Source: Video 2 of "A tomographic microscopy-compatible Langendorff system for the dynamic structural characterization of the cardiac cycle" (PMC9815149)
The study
The authors adapt an isolated, perfused (Langendorff) heart system to synchrotron X-ray phase contrast tomography, so that a beating rat heart can be imaged in 3D over time.

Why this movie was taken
It is a resliced view of the time-series from the one successfully imaged heart (female Wistar rat, 12 weeks), hanging from aortic and left atrial cannulae. No drug or stain is described; grey levels come from phase-retrieved X-ray projections. Projections from many beats were sorted by ECG and reconstructed at 1 ms steps, so the movie is a composite heartbeat, not a single live one. About 191 time points are described, so the 192 frames are probably about 1 ms apart; no clock is visible in the frames supplied. Pixel size in the data 2.75 µm, spatial resolution 10.6 µm; scale bar 1 mm. The scanned region includes left ventricular chamber, septum and right ventricular wall, but which appear where in this reslice is not labelled. Single panel.

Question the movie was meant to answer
How do the heart wall and its internal structures move and change shape over one cardiac cycle?

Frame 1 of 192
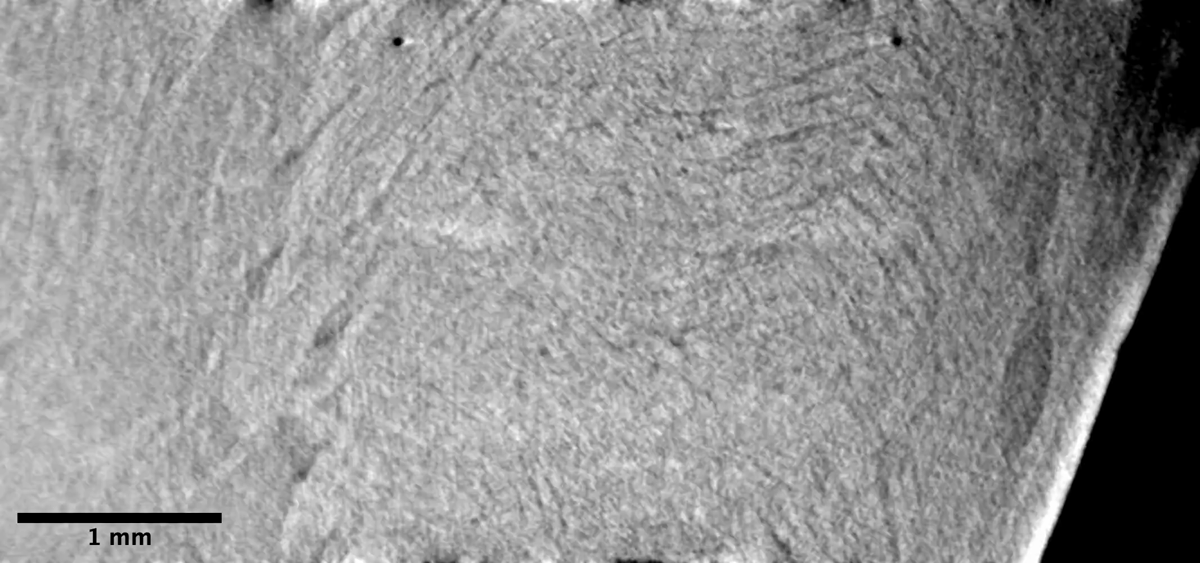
Heart muscle is an electrically coupled network of cardiomyocytes, grouped into aggregates a few cells thick and separated by collagen-lined clefts and coronary vessels. Each action potential raises cytosolic calcium, myosin pulls on actin, and the cells shorten along their length while thickening sideways. Because their orientation rotates through the wall, shortening also twists the ventricle, and aggregates sliding along the clefts help the wall thicken; calcium reuptake then lets it relax and refill. In this isolated rat heart, perfusate through the aortic cannula sustains the coronary circulation, and the composite beat tests how these parts move together.

Contrast here comes from density, without stain. The wall appears intact and layered: long, obliquely running strands on the deep side and a finer-grained middle region, where myocytes are probably cut more nearly across their axes. Deep to the strands lies smoother material, and a scalloped, less dense pocket opens between them, so this is probably the trabeculated inner surface facing a fluid-filled ventricular chamber. The elongated, less dense space just beneath the outer surface is probably a coronary vessel, although a narrow recess of a chamber could look similar.

A companion axial movie of the same heart carries its ECG, and places this moment just after the main positive peak. The muscle is therefore probably near the end of filling, with contraction about to begin.

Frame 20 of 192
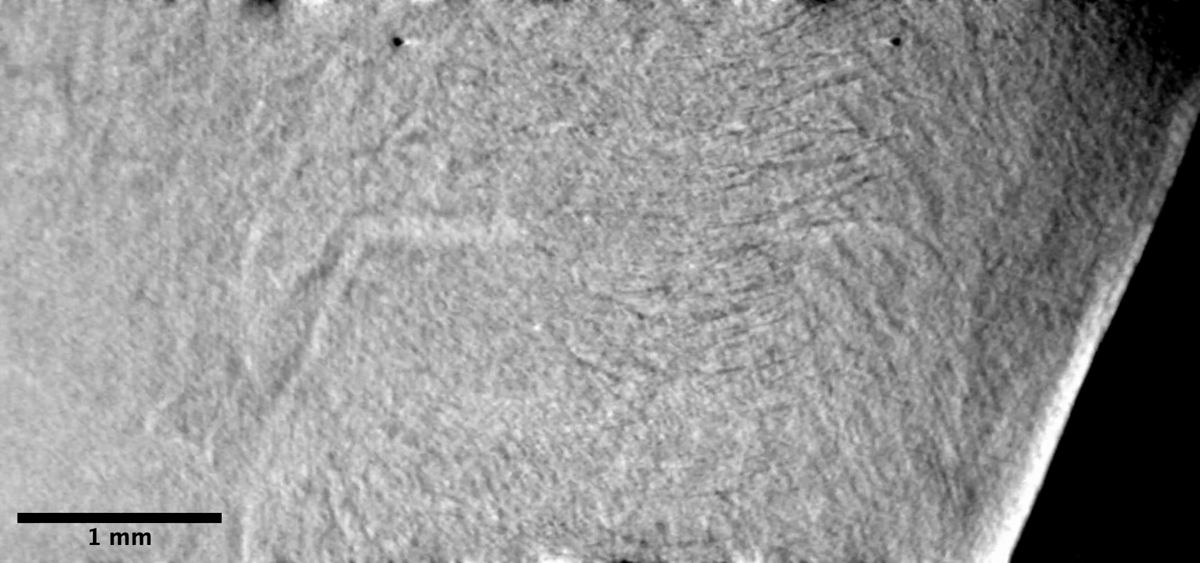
The heart wall begins its inward stroke: it is almost still for the first 5 ms, then speeds up to about 0.012 mm per millisecond, so its outer surface has moved in by roughly 0.1 mm after 19 ms. In the companion axial movie the ECG falls from its main peak during this interval, so myocytes are probably starting to shorten just after ventricular depolarization. Swing or recoil of the hanging heart may add to the movement, but the phase suits early systole.

Different muscle layers also pass through the section. The oblique strands on the deep side give way to a rounded bundle outlined by less dense clefts, probably a trabecula at the chamber border, while fine clefts on the side nearer the surface multiply and spread down through the middle region. Because sheets cannot be rebuilt this fast, the cause is probably twist or lengthwise displacement carrying them across the plane, perhaps with some shearing along the clefts.

The less dense space beneath the surface broadens from about 0.25 to 0.6 mm, then its outer margin blurs. A vessel cut more lengthwise, a chamber recess or less dense muscle could all look like this, and the widening need not mean filling, since a wider part may have moved into the section.

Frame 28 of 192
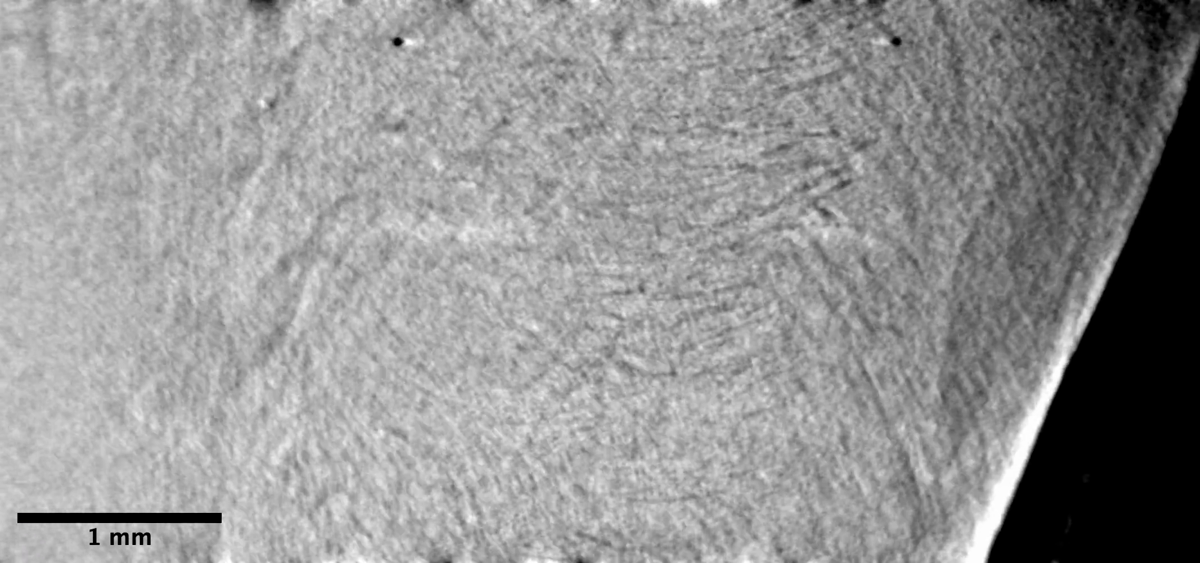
The wall's inward movement speeds up: its outer surface travels a further 0.08–0.1 mm in about 8 ms, roughly twice the earlier average rate. Steady one-way motion like this suits muscle developing force synchronously, though swing of the hanging heart would also look smooth.

The inner margin of the less dense space sharpens into a tapering recess and moves inward together with the surface. Because both sides travel by similar amounts, the space is being carried along more than filled or emptied. This still fits a chamber recess, but the texture inside it means less dense or poorly resolved muscle remains possible.

Myocyte aggregates keep passing through the plane. Clefts beside the finer middle region persist and shift, some merging into longer oblique lines, and a long straight strand emerges beside the recess, while the deep oblique cleft fades. The layers change unevenly, so twist or shear between aggregates is probably added to whole-wall displacement.

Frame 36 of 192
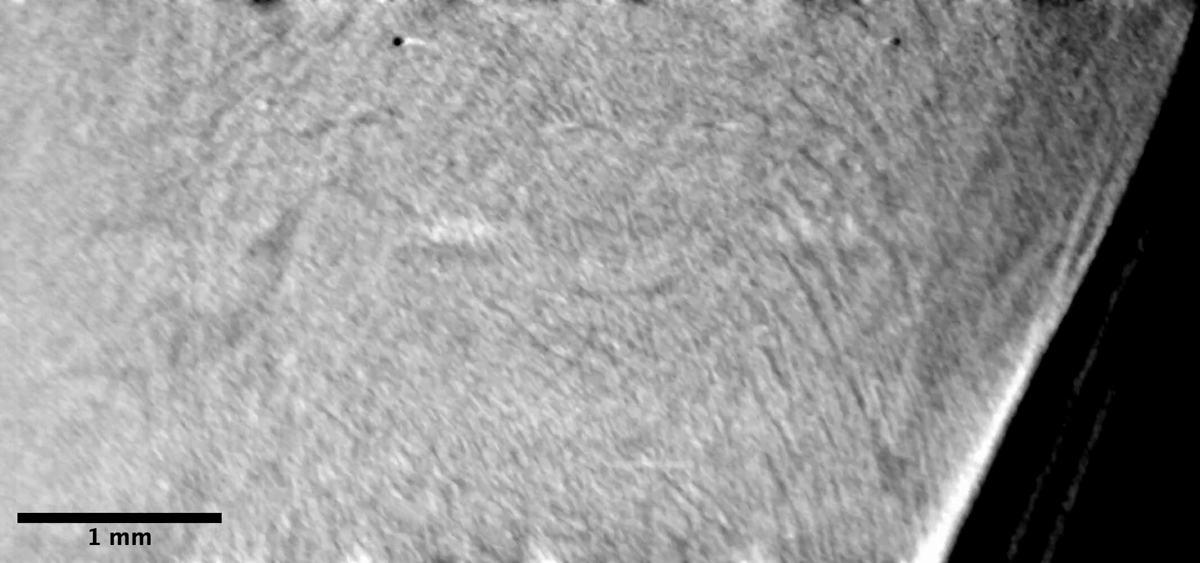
The heart wall is now moving at its fastest so far. The outer surface shifts inward by about 0.1 mm at one end of the section and 0.2 mm or more at the other within 8 ms, mostly in the second half of that interval. This unequal travel means the wall is tilting as well as shifting, as regional contraction or torsion would produce. A pendulum-like swing of the whole heart remains possible, and the wall does not clearly thicken.

The myocyte aggregates change orientation in section: the transverse clefts of the middle region thin out, and longer oblique strands, briefly curved into an arch beside the recess, take their place. Layers with a different myocyte direction are probably being carried into the plane, with perhaps some shear. By the end, the doubled surface and streaked texture suggest motion the reconstruction cannot freeze, so some lost clefts may only be blurred.

The recess still travels roughly with the surface, but its margins fade, so I cannot say whether it is emptying.

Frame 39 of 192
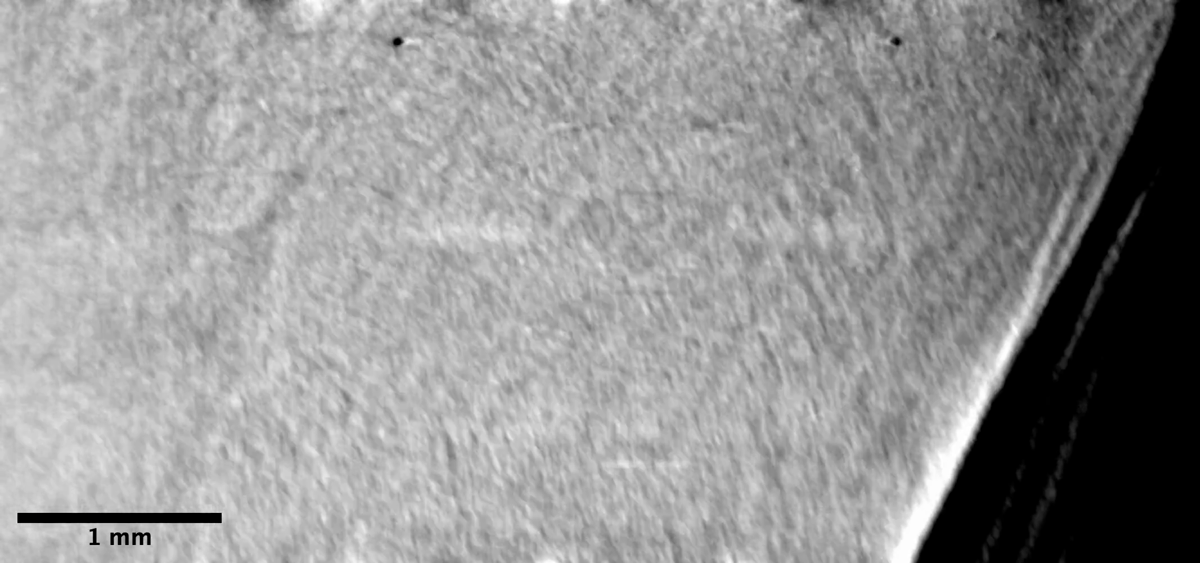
The heart wall keeps moving inward at about the peak speed it had reached. Its outer surface travels a further 0.08–0.15 mm in about 3 ms. The end that led still moves further, but slows slightly while the lagging end speeds up, so the tilt now grows more slowly. In the companion ECG this fast stroke follows the sharp negative deflection by only a few milliseconds, so it is probably ventricular systole, with torsion or swing of the heart added.

The myocyte aggregates become harder to follow: long strands beside the recess break up and fade, the arch is gone, and much of the section shows short, fine oblique texture. Deep in the wall, a less dense cleft still borders a faint rounded outline, much like the bundle seen at the chamber border around frame 20; it is probably a trabecula carried along with the wall. Surface travel of up to 0.05 mm per millisecond far exceeds the 10.6 µm resolution, so lost clefts cannot be read as closing as the wall thickens. The recess likewise dissolves into a diffuse, less dense zone, so emptying remains unproven.

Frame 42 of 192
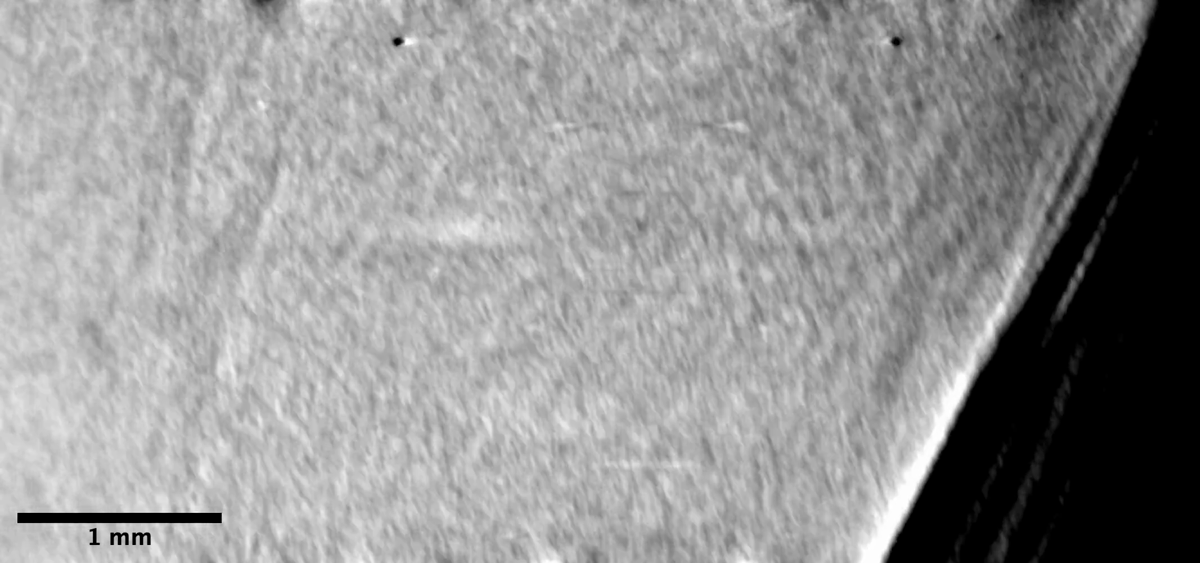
The wall keeps travelling inward at almost constant speed, with no sign yet of the slowing that would mark the end of this stroke. Its surface moves about 0.1 mm at the lagging end and 0.12–0.15 mm at the leading end in roughly 3 ms, in similar steps, so the tilt grows only slightly. This suits continued contraction or torsion, or momentum of the swinging heart.

Deeper in, the rounded outline opens into long, nearly parallel oblique margins beside a less dense cleft. The cleft is probably a fluid-filled gap between trabeculae or along the inner surface of the wall, now cut more lengthwise as the muscle passes through the plane. It stays open while the wall moves at its fastest, so contraction has not yet squeezed it shut here. The middle myocytes still show short oblique texture, part of which may be motion streaking.

Beneath the surface, the diffuse less dense zone regains the form of a tapering band nearly parallel to the surface. If this is the recess, it had blurred or left the plane rather than been squeezed shut.

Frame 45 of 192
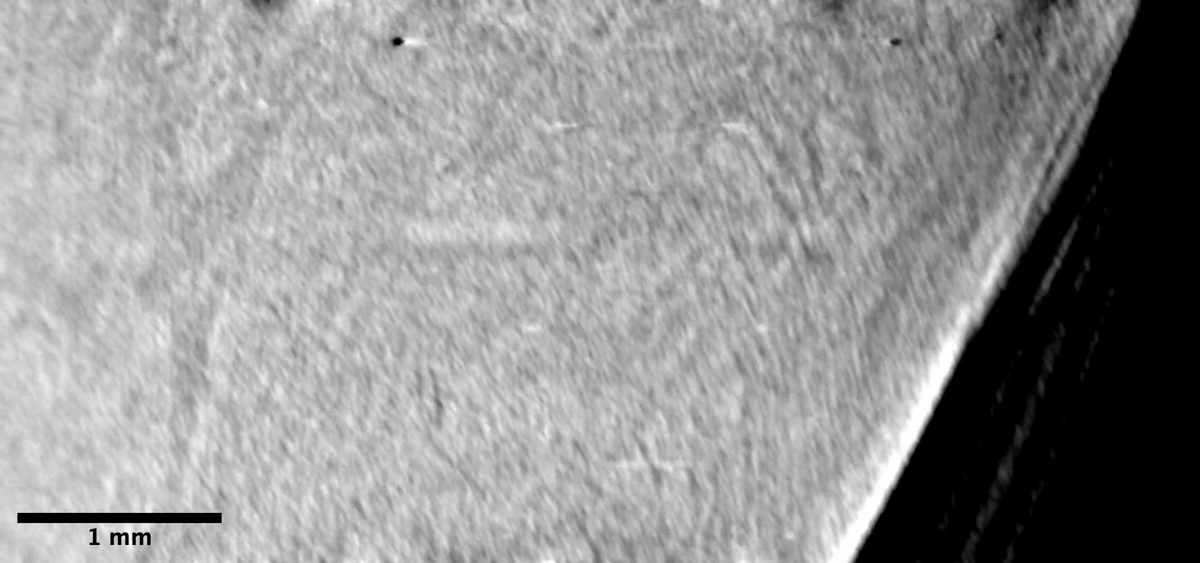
The wall is still being drawn inward with no clear braking, but it is pivoting again. Over about 3 ms the leading end of its surface moves roughly 0.15 mm in near-equal steps, while the lagging end covers only about 0.07–0.08 mm, less than before. Uneven shortening or torsion could do this, as could rotation of the hanging heart. The deep oblique boundary shifts the same way by about 0.1 mm, so much of the wall moves together and thickening is still not evident.

Among the myocyte aggregates, a set of curved, nearly parallel clefts emerges just deep to the recess, and a short cleft appears in the middle region. They sharpen while the wall is still fast, so motion blur alone probably did not hide them earlier; twist or lengthwise displacement probably brought differently oriented layers into the plane. The less dense band follows the surface while its tapering end fades, which could be the recess leaving the plane or narrowing.

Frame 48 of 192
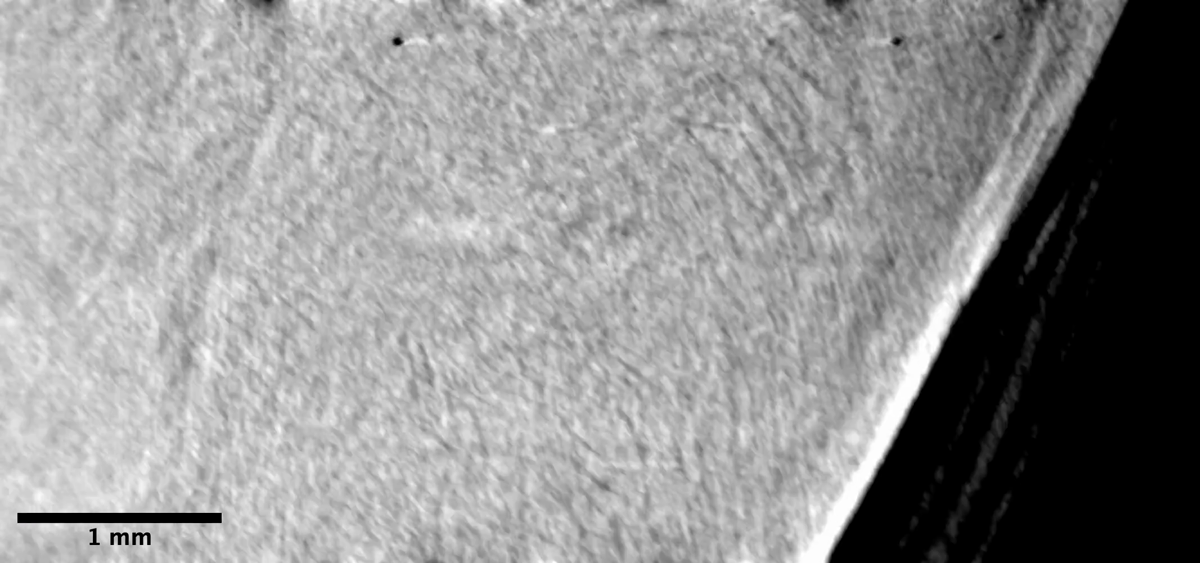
The inward stroke is starting to brake. The leading end of the wall surface covers about 0.11–0.12 mm, in steps that shrink from roughly 0.05 to 0.03 mm per millisecond, while the lagging end moves only about 0.05–0.06 mm. Myocyte shortening approaching its limit would do this, but so would a swinging heart nearing its turning point.

As motion eases, the muscle aggregates become easier to resolve. The curved clefts deep to the recess multiply into a nested arch, and short clefts of varied direction replace part of the uniform oblique streaking. Some of that streaking was therefore probably blur, although twist may also be carrying curved layers into the plane.

The deep oblique boundary lengthens but shifts little, so it no longer keeps pace with the surface. The muscle between them does not thicken in this section; local shear, rotation or a changing cut could explain the mismatch. Over the recess, a denser strip with its own inner line becomes clearer, perhaps a thin outer muscle layer.

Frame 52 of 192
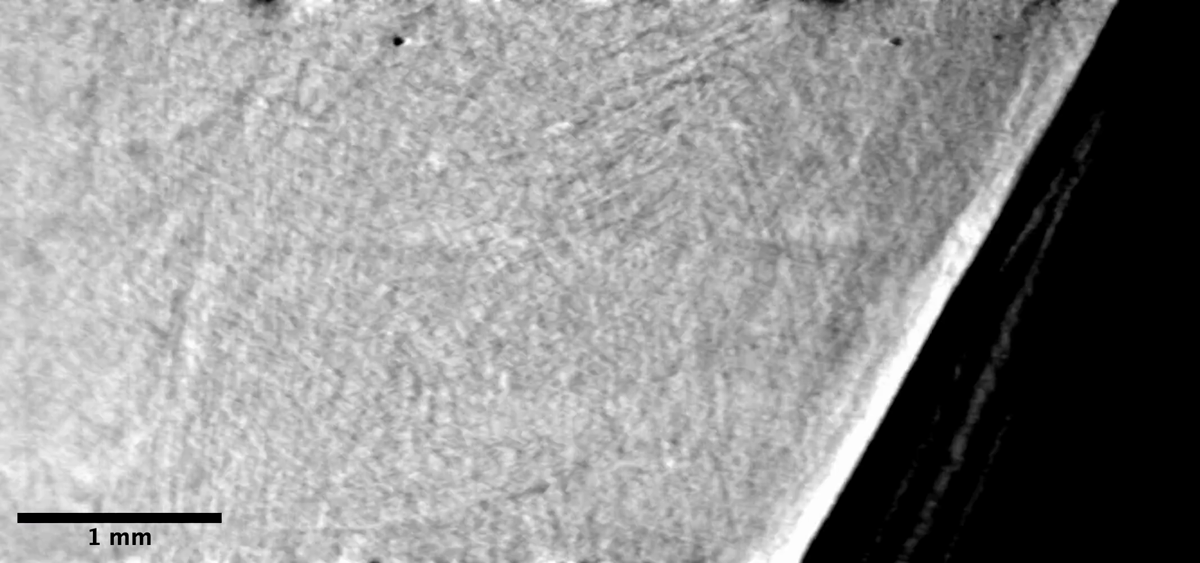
The inward stroke is losing speed unevenly, and the wall now pivots more than it translates. Over about 4 ms the lagging end of the surface is nearly still, moving only 0.04–0.05 mm in all, while the leading end still covers about 0.13 mm at a fairly even 0.03 mm per millisecond. Shortening that finishes at different times along the wall, or torsion, could cause this; so could rotation of the hanging heart.

The myocyte aggregates change most deep to the recess. The nested arch gives way within about 2 ms to long, parallel clefts slanting the opposite way, which meet the remaining arch limb in a chevron. Motion has already eased, so blur alone is unlikely to explain the switch. Twist or displacement across the plane has probably brought in another sheet population, and these clefts cannot be read as the same ones rotating.

The deep boundary again shifts inward, by roughly 0.1 mm, similar to the nearby surface, so thickening is still not evident.

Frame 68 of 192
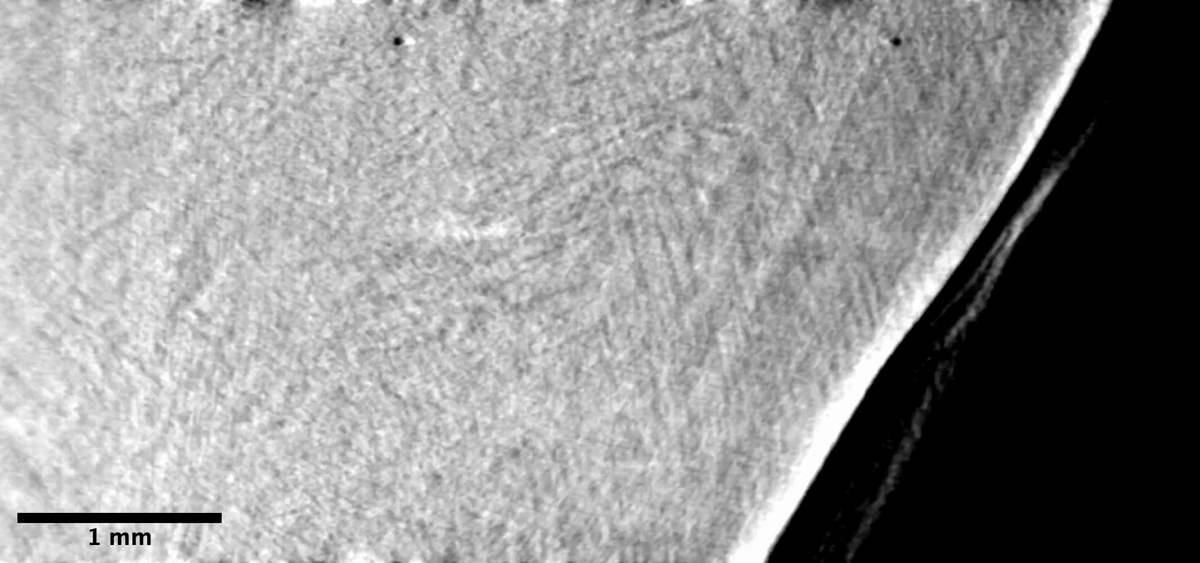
The wall is approaching the end of its inward stroke, probably near its most displaced state. The lagging end of the surface is almost still, moving about 0.04 mm or less, while the leading end creeps in by about 0.18 mm over 16 ms, slowing from nearly 0.02 to about 0.01 mm per millisecond. From about frame 63 the straight surface also bends, bulging near the lagging end and flattening inward farther along. Rigid swing alone would not bend it, so uneven myocyte shortening becomes likelier, although a curved region turning into the plane remains possible.

The chevron's steep limb fades, then a nested arch of clefts redevelops by frames 65–68. This slower turnover suggests residual twist or through-plane motion.

The less dense zone beneath the surface now shows fine oblique clefts, so my chamber-recess reading looks doubtful; a superficial muscle layer fits better. The deep boundary shortens and fades without moving outward clearly from its place, so wall thickening remains unproven.

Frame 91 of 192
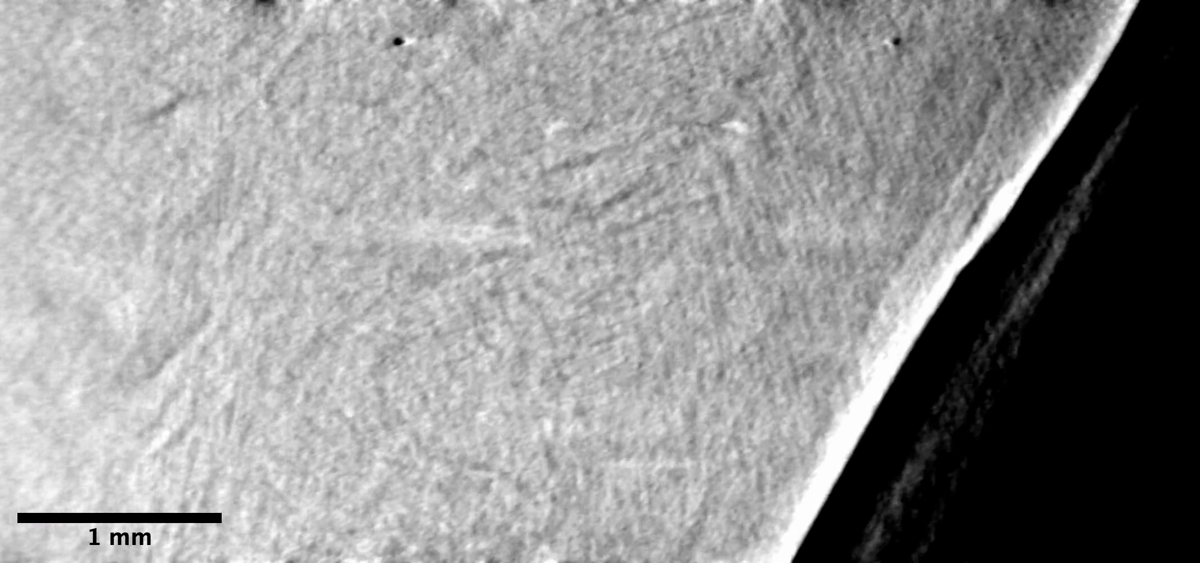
The wall passes its turning point and begins its return, so contraction has probably given way to relaxation, although recoil of the hanging heart could reverse it too. Its surface is nearly still between frames 68 and 76, then moves outward slowly at first and faster after frame 79. By frame 91 both ends have returned by about 0.1 mm, with little pivoting. A bend in the surface persists and drifts along it, which suggests lengthwise or twisting displacement.

Around the pause, the myocyte aggregates form their clearest nested arch, holding nearly the same position through frames 72–79. That supports real sheet architecture briefly at rest. Once the wall moves outward, the steep limb breaks up and the gently sloping clefts remain, probably because untwisting or through-plane motion carries the arch away.

A thin layer under the surface appears to broaden while oblique clefts reappear deeper in. Recoiling muscle or a changing cut could explain both, so they do not demonstrate wall thinning or refilling.

